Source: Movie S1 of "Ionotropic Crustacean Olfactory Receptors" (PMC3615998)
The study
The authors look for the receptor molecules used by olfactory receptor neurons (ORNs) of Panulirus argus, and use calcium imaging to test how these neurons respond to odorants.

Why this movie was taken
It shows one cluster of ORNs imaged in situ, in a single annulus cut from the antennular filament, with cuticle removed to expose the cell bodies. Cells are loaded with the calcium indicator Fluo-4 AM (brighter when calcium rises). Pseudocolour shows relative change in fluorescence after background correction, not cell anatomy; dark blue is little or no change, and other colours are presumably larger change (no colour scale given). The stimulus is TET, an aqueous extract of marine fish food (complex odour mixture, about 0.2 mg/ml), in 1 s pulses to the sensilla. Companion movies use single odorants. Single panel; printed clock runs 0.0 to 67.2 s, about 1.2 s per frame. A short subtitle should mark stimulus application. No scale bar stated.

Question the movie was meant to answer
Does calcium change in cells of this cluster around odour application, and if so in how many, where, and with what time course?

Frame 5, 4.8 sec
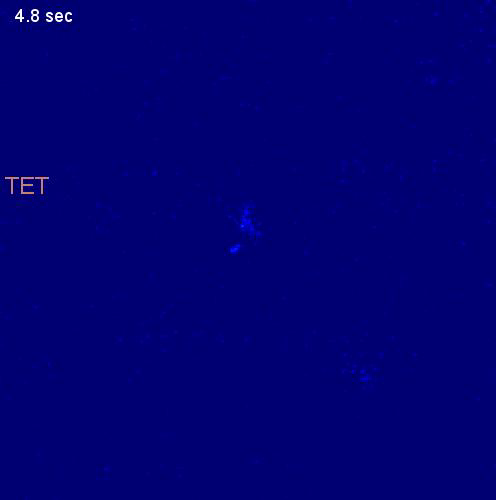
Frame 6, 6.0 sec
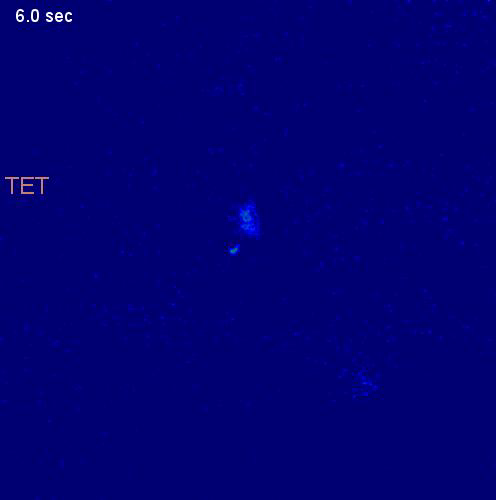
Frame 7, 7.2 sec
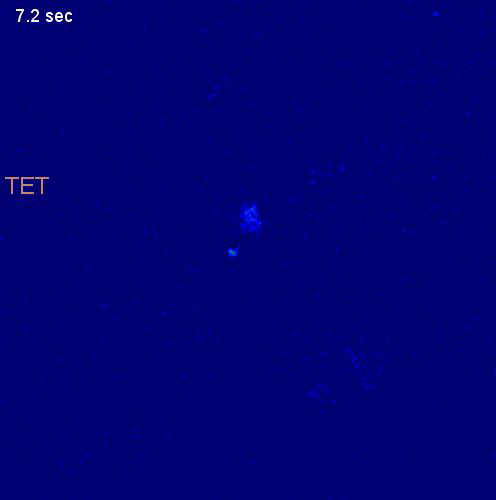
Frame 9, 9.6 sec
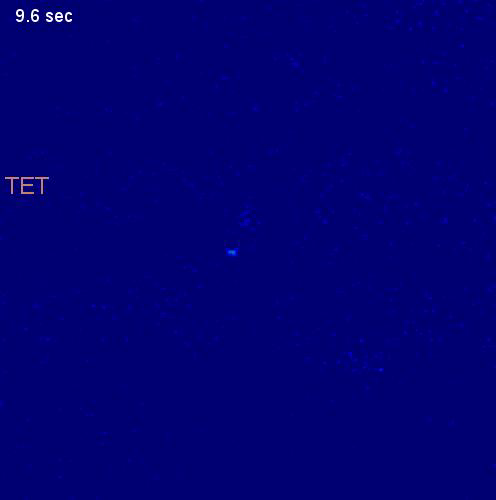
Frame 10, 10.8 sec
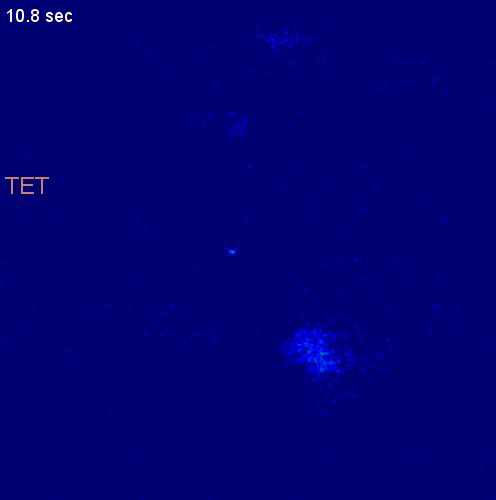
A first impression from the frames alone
One neuron is active before, during and after the odour response, out of step with the other cells. Seen: a soma-sized transient at 4.8-7.2 s precedes the shared onset at 10.8 s. Further rises centred on the same place peak near 18, 24, 32, 55, 60 and 65 s. At 32.4 s the joint signal peaks on this neuron's side while the large group is falling, and from 54 s it rises alone. Established: spontaneously bursting receptor neurons occur in lobsters. Inference: this is probably a burster among ordinary odour-driven neurons, and the movie may show how an odour pulse changes its timing. A neighbour overlaps the 18-32 s peaks, so those are less secure.

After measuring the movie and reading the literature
One lobster smell neuron fires off-schedule
In one cluster of lobster smell neurons, one cell shows calcium rises before, during and long after a food-odour pulse, out of step with the three other regions measured, which fits the spontaneously bursting neurons already described in this animal.

What is missing comes first: no spike recording, long odour-free baseline, blank pulse or repeated TET trial exists for this cell, so neither intrinsic bursting nor an effect of odour on burst timing can be tested here.

What is seen is one cell of four traced regions, in one cluster. Beside the tiny bright spot, a soma-sized area brightens at 4.8-7.2 s, at its peak about six times the largest blob in the masked background, while its two neighbours stay dark. A weak blip in the large group at the same time counts against this event being wholly private. The cell joins the odour response about 2.4 s after the upper neighbour, then rises and falls several times.

The main doubt was overlap with a soma 16 pixels to the right. Separate templates favour the first cell for all three middle peaks: the 31-33 s rise matches its isolated late image (correlation 0.97) rather than the neighbour (0.34), and the 18 and 24 s rises less strongly so. From 54 s it is active almost alone, with three peaks. The neighbours are not perfectly smooth: the upper one has a second bump near 30 s, just before the cell's 32 s peak. The dip at frame 31 is a copy of frame 34, and the display floor may hide activity at 41-53 s.

In two of three companion movies of the same cluster the position is active again. Under arginine it rises about 89 s, well after the second pulse, and is high before the third, while its upper neighbour answers all three. Under aspartate there is one event in 187 s; under acetylcholine none at this position.

The best explanation, about 70% likely, is an irregular spontaneously active receptor neuron of the known bursting class, also recruited by food odour. The same group showed such cells with calcium imaging and patch recording, mixed among ordinary neurons; later papers build on this. Irregular timing, long silences and the arginine plateau count against a healthy regular burster; a stressed cell is the main rival.

The source paper, in the passages read, does not discuss the cell. Its heat map has a weak stripe near 58-65 s in neuron 13, probably the late rise or its leakage, though the arginine plateau is not evident there. The observation is real and the explanation ordinary.

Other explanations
1. Damaged or calcium-overloaded cell (about 15%). For: in S2 up to 94% of A's pixels reach the display ceiling, with a plateau of about a minute. Against: repeated falls in S1 and early S2, and near-baseline S3 with one transient; but recording order of S2 and S3 is unstated, so recovery is unproved.

2. Slow oscillation triggered by odour in a normally silent cell (about 10%). For: A joins the TET response; in S1 the late activity follows odour by 40 s. Against: the single pre-onset event, and the S2 rise not aligned to a pulse.

3. Motion, overlap, splice or display artefact for the whole pattern (about 5%). Frame 31 gives a false dip, not peaks; templates and non-overlapping flanks agree.

For the 4.8-7.2 s event only: early odour leak or flow artefact (about 20%). For: starts in the frame where the label appears, weak blip in the large group, C bursts of its own are possible. Against: B and C stay at baseline until 10.8-12 s, and labels do not track pulses in S2, where C responds about 7, 1 and 6 s after the three labels.

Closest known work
Nearest, opened: PMC3325939 (Bobkov 2012). Same: P. argus in situ clusters, TET, rhythmically active ORNs with calcium oscillations matched to bursts, mixed with non-oscillating ORNs; brief odours evoke bursts phase-dependently (it cites Bobkov and Ache 2007 for this). Different: many cells with spike recordings; not this cell. Left as new: only this uncommented example.
PMC4711578 (opened): bursting ORNs burst spontaneously and are entrained by odour; uses P. argus data, modelling paper.
PMC12991211 (opened): juvenile P. argus, Fluo-4; oscillating ORNs read as bursters, TetraMarine responses in a different cluster.
PMC7224200 (search opening only, not opened): intrinsically bursting ORNs and odour tracking.
Bobkov and Ache 2007: seen only as a reference, not read.

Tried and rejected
First centroid table was placed too low, on the bright spot; redone. A regular rhythm for B in S3 (39 peaks) is not claimed: its largest spectral peak holds 5% of power and autocorrelation is weak. A fixed period for A is rejected. The 36 s dip is a duplicated frame. In S2 the disk at B's position rises with A, but B's far flank stays mostly low, so this is leakage rather than B. Digitising the Fig 6B row failed (no output); it was read by eye. Not all visible cells were traced, so A being the only such cell is not claimed; C also fluctuates in S4.

